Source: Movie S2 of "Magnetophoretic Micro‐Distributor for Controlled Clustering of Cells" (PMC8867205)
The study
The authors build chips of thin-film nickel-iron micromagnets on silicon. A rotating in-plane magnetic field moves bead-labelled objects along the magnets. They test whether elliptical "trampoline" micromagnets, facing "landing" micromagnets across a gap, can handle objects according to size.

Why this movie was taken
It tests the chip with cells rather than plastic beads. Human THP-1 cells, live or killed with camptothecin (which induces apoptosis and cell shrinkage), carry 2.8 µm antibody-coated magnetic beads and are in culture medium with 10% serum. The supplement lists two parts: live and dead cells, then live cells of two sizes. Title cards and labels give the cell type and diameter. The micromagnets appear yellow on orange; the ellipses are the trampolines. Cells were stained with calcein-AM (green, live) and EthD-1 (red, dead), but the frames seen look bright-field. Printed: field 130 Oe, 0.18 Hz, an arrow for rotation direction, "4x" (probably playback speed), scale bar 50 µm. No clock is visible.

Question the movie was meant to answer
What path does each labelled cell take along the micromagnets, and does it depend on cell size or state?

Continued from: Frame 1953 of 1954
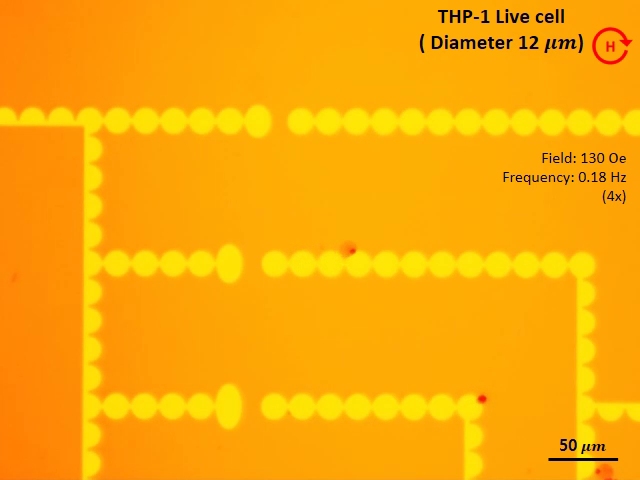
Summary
Bound beads act as handles on the THP-1 membrane. As the clockwise field rotates, moving magnetic traps tow each passive cell along the magnet edges, at best about one disc per 17–21 frames (nominally one 5.6 s turn), with occasional holds of a turn or more. By frame 345 the live cell (printed 17.1 µm) has crossed the first gap, while the dead cell (13.3 µm) has turned back. The live cell enters a chamber at frames 413–465 and still circulates there at frame 1129. The dead cell crosses the second gap between frames 473 and 717, and enters a separate chamber by frame 1129. In the second part, a 16 µm live cell crosses the first gap between frames 1169 and 1373. A 12 µm live cell, first seen at frame 1377, turns back there by frame 1657, crosses the second gap by frame 1901 and steps normally to frame 1953. Both large cells are captured from below the midline of the first gap. Release probably reflects how firmly each trampoline holds the bead, with a larger body keeping the bead in a weaker part of the trap.

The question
The movie answers this partly. The paths are clear: large cells cross at the first trampoline, while small cells turn back, descend the column and cross at the second. The live pair gives the best evidence for size, because state is constant (16 µm, frames 1169–1373; 12 µm, frames 1377–1901). The dead cell takes the small-cell route (frames 345, 473–717), so its death need not be sensed. Supplementary Movie 1 of the same paper, made with micro-objects of three sizes, shows the same two routes, one object crossing first and another turning back to cross at the second, so no cell state is needed to produce them. In the first pair the live outline is the larger at every edge definition (roughly 14–16 against 7–15 µm), but its stronger contrast biases this, so the printed diameters cannot be checked closely. One cell per condition, unknown bead number and position, cuts in the movie and no large dead cell leave an independent effect of state open.

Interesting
The small live cell waits about two turns on the first trampoline before turning back (frames 1453–1485), then needs about five turns at the second gap (frames 1821–1901), slipping back and swinging into the gap before capture. It may sit close to a release threshold where two magnets compete for one bead. I am confident of the delay, because a pinned body keeps rocking with the field, but less sure of the cause. In related magnetic-film chips, transfer depended on particle size relative to the gap (PMC8224445, PMC9783610). Repeating the crossing many times with size-graded cells of known bead load would give release probabilities.

The dead cell misses about three turns while the live cell moves on under the same field (frames 765–921). Below a critical frequency beads normally stay locked, and above it they slip (PMC7392889). A weak or single bead, contact of the ragged body with the surface, or drag could explain local misses. Slipping is well supported; its link to death is not, since the live cells also hold at times (frames 137–157, 1453–1485). Varying frequency for size-matched live and dead cells would test this.

The dead cell keeps its bead through the gap, a sharp corner and chamber entry (frames 717–1129), with its pale body pivoting around it. Its surface antigen and some membrane support probably survive camptothecin. I am confident about retention, but not about how. Staging cells with annexin V and EthD-1, then raising the towing force until the beads detach, would show when attachment fails.

